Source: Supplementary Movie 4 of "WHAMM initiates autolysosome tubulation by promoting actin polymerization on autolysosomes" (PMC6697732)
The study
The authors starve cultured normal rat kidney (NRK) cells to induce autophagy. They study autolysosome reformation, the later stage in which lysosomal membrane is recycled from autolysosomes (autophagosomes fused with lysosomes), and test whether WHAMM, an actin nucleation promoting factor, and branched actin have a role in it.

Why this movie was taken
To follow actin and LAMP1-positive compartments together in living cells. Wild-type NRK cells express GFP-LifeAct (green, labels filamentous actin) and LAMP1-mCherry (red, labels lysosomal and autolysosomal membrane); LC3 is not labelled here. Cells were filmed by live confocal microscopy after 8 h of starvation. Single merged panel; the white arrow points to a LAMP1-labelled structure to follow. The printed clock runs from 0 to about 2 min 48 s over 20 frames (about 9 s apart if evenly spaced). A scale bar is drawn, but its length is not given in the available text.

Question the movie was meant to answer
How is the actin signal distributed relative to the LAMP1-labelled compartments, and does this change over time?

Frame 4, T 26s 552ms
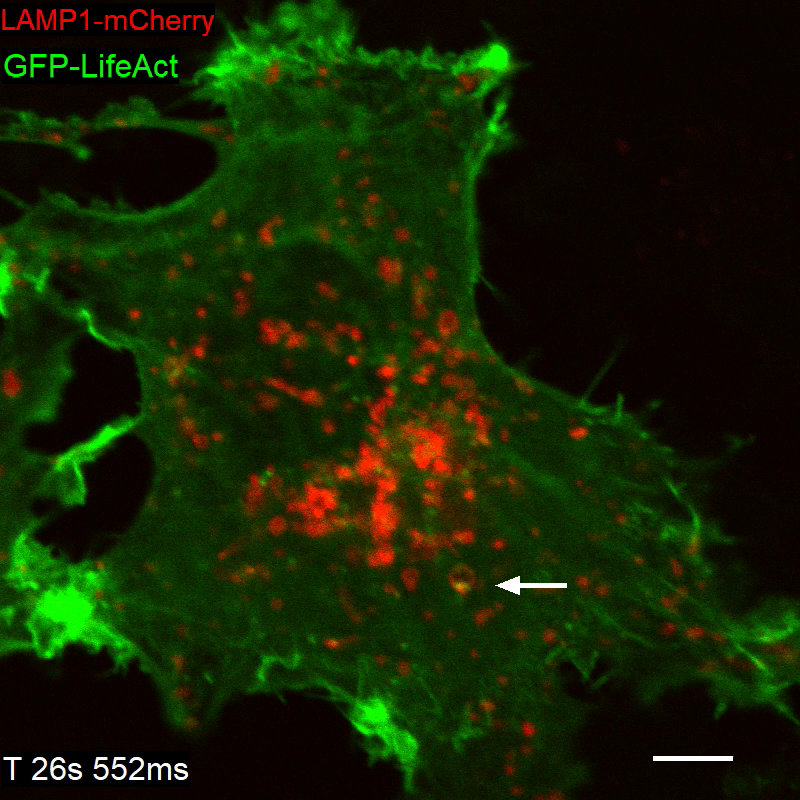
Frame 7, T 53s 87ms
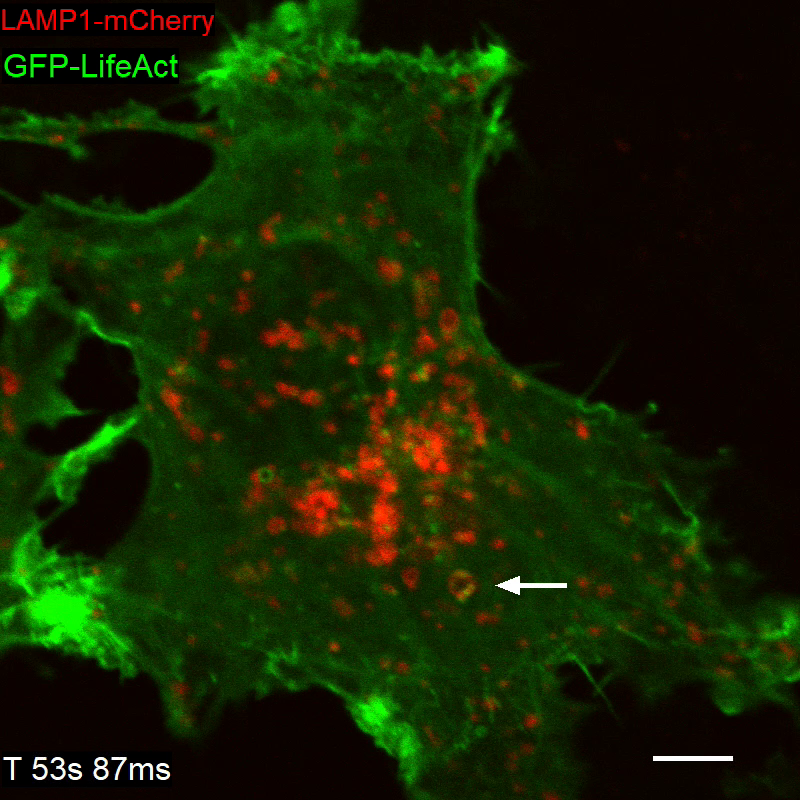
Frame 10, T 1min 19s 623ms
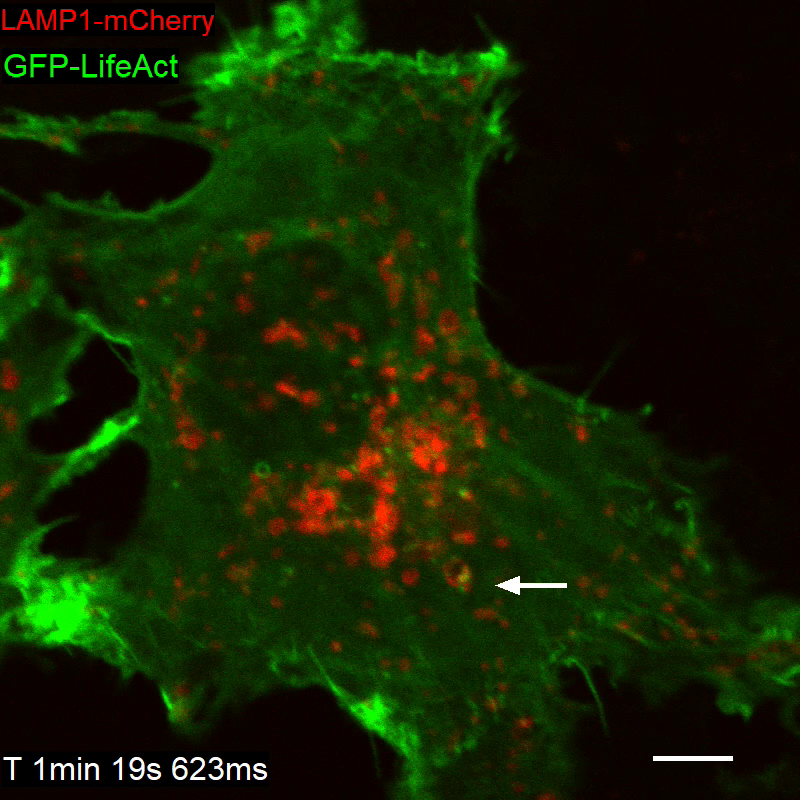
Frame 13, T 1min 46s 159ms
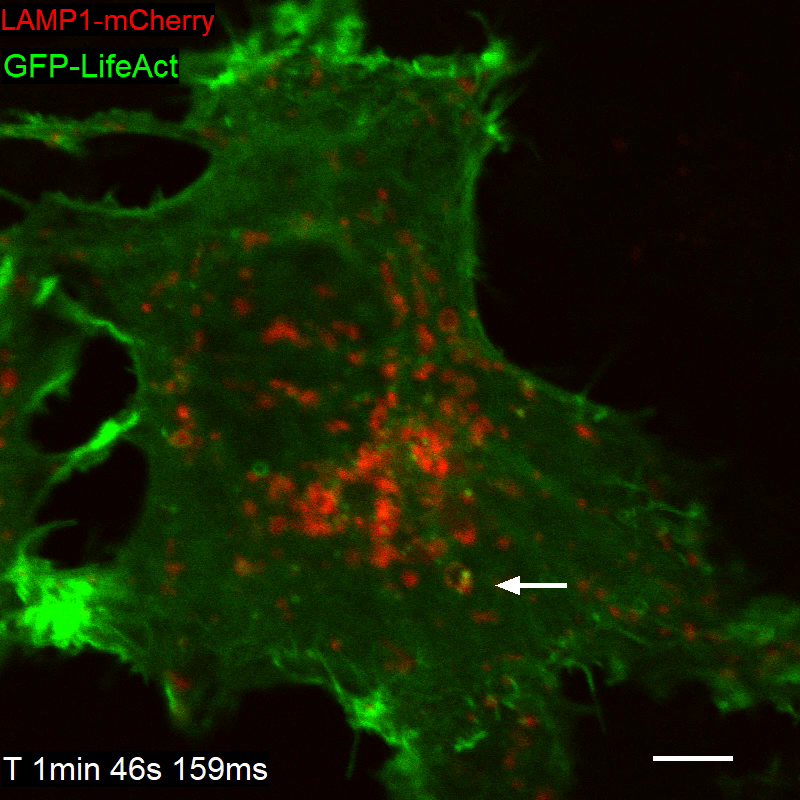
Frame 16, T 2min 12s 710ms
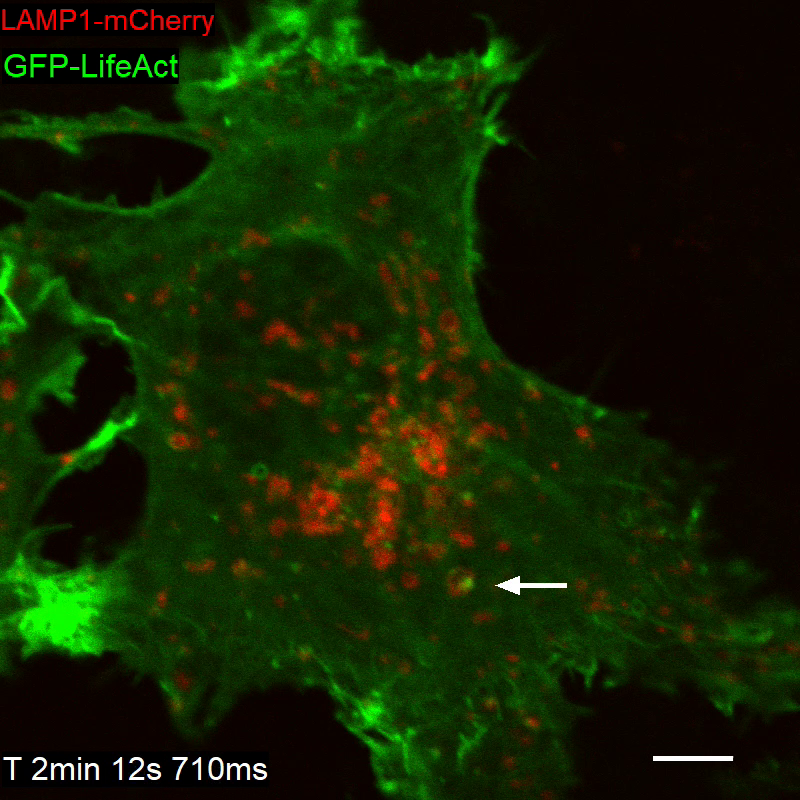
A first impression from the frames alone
A nearly stationary, fully encircling actin ring with little LAMP1 lasts for over two and a half minutes. Seen: LifeAct forms a closed small ring around an unlabelled lumen, nearly in place from about frame 2 to 20, with little LAMP1 of its own, in contrast to the one-sided patches on LAMP1 compartments. Known: endocytic and macropinocytic actin coats commonly last seconds to tens of seconds, so this persistence is notable. Inference: it could be a stalled macropinosome, an endosome, an actin-caged damaged organelle or mitochondrion, or an autophagosome not yet fused with lysosomes.

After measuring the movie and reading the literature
A small flat actin ring tilts inside a cell
In one starved rat kidney cell, one actin ring about 0.8 micrometres across, with no detectable lysosome label of its own, lasts the whole 2 min 48 s movie and in 3 of 20 frames turns into a bar of nearly the same length, as a flat hoop seen edge-on would and a coat all round a vesicle would not.

One ring in one cell is the whole sample, and the tests that would identify it (z-stack, second actin label, membrane, mitochondrial, midbody and LC3 markers) cannot be run on this file.

The reader's observation stands. A LifeAct ring 0.79 um across, scaled with Fig. 3f, is present in 20 of 20 frames over 168 s without loss of signal. Its rim has no measurable LAMP1 once neighbouring vesicles have moved away, after about frame 10; before that, contact prevents a clean reading. It is not fixed: it wanders 0.6 um, independently of the lysosome cluster, with negligible drift.

What the reader missed is that it is not always a ring. In frames 1, 4 and 15 it is a bar with two bright ends, and the ring soon returns. A tilting flat hoop explains this best. In the 5 most tilted frames the tilted-ring fit beats a deformed loop 5 of 5 times, with an unchanged long axis. In the 8 most face-on frames the centre is darker than any simulated spherical coat, 8 of 8. Edge-on frames brighten by 1.18-1.52, where a sphere or a squeezed shell predicts at most 1.08, and integrated signal is 0.90 of face-on.

Some measurements go the other way. Over all 20 frames the tilt model wins only 10, because near face-on the two cannot be told apart. The deformed-loop fit lengthens from 6.50 to 6.99 px, as mild squeezing would. One face-on frame has a fuller centre (0.41) than a pure hoop predicts. Selecting frames by fitted tilt is partly circular. I hold the hoop or short-band geometry at about 75%.

This counts against a complete macropinosome or endosome coat. It does not decide what the hoop is: a ring on a mitochondrion or phagophore, a midbody-remnant ring, or a membrane-free or LifeAct-induced actin ring all remain. Cause, stiffness and attachment are untested.

No other movie labels actin (0 of 3). One ring-like object in the WHAMM-knockout inset of Fig. 3g is suggestive only, and Supplementary Fig. 4b and Fig. R2 show none. The paper uses this movie for actin puncta on autolysosomes, and its crop omits the ring.

The nearest paper opened, PMC6393429, describes transient circular F-actin near omegasomes during induced mitophagy; I did not see its lifetime plot. Midbody actin patches, mitochondrial cages, macropinosome coats and comet tails differ in form. What is left as new is a single long-lived, tilting, LAMP1-poor actin hoop: a modest lead.

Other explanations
A. Macropinosome or endosome with a complete actin coat. FOR: actin-coated macropinosomes exist. AGAINST: centre too dark in 8 of 8 near-face-on frames, and a sphere should not become a bar in 3 of 20; published coats are transient. 12%.
B. Vesicle squeezed between neighbours. FOR: LAMP1 vesicles touch it in frames 1-9; deformed-loop fit is as good in 10 of 20 frames; a slight lengthening is measurable. AGAINST: loses in 5 of 5 tilted frames; a shell drawn out in z predicts 0.79-1.08 for edge brightness (seen 1.18-1.52) and 0.47-0.65 for integral (seen 0.90). 13%.
C. Actin cage on a damaged mitochondrion or coat on a donut mitochondrion. FOR: F-actin cages and circular F-actin are known. AGAINST: no damage imposed; circular F-actin there called transient. Untested. 15%.
D. Phagophore, omegasome or unfused autophagosome. FOR: starvation, low LAMP1. AGAINST: the published JMY/LC3 actin is a comet tail; an ER-tethered ring would be expected to turn less. Untested without LC3. 12%.
E. Internalised midbody remnant. FOR: LifeAct-associated, can lack CD63, long-lived. AGAINST: published patches often asymmetric with tails, constantly remodelling. Untested. 20%.
F. Membrane-free or LifeAct-induced ring. FOR: open centre, shape kept; Lifeact overexpression can disturb actin (abstracts). AGAINST: one object only, no low-expression control. 20%.
G. Surface pit, ruffle or filopodium. AGAINST: lies among LAMP1 vesicles in the same plane, moves and tilts. No z-stack, so not excluded. 5%. (Rest: other.)
H. Codec, drift or repeated frames: excluded; frame differences 4.5-5.5 grey levels, drift 0.3 px or less.

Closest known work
Nearest: PMC6393429 (passages read), 'circular F-actin' seen with LifeAct-EGFP near omegasomes in Parkin mitophagy. Same: circular shape, probe, autophagy setting. Differs: induced mitochondrial damage in HeLa + Parkin, called transient; its lifetime plot and image sizes were not viewed, so a similar object there is not excluded.
PMC6639393 (passages read): actin patches on internalised midbody remnants, some without CD63; often asymmetric, with tails, dynamic.
PMC5932465 (passages read): F-actin cages on damaged mitochondria after CCCP.
PMC8590015 (passages read): transient actin coats on macropinosomes.
PMC6314544 (passages read): comet tails on JMY/LC3 vesicles in starvation.
PMC3248424 (abstract only): cytoplasmic rods and rings, 2-5 um, not enriched in actin.
LEFT AS NEW: one long-lasting LifeAct hoop of about 0.8 um, low in LAMP1, that goes from face-on to edge-on and back without losing signal.

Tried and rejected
First crop lay 40 px too low and missed the ring. My first simulation used an 80-degree tilt and averaged frames, giving a peak ratio of 1.57; repeated frame by frame at 65 degrees it is 1.18-1.52, and the later figures are used. Deformed loop, sphere, oblate hollow shell, z-elongated shell and long open tube were fitted or simulated; the tube has the dark centre but hardly narrows edge-on (minor/major 0.83-0.85) and the oblate shell is too full face-on. Step-to-step axis rotation (7-54 degrees) is sign-ambiguous and not used. Search for further rings: no persistent second one among the sites shown. Two searches for free or doughnut-shaped actin rings in cells found no match, titles and abstracts of open papers only.

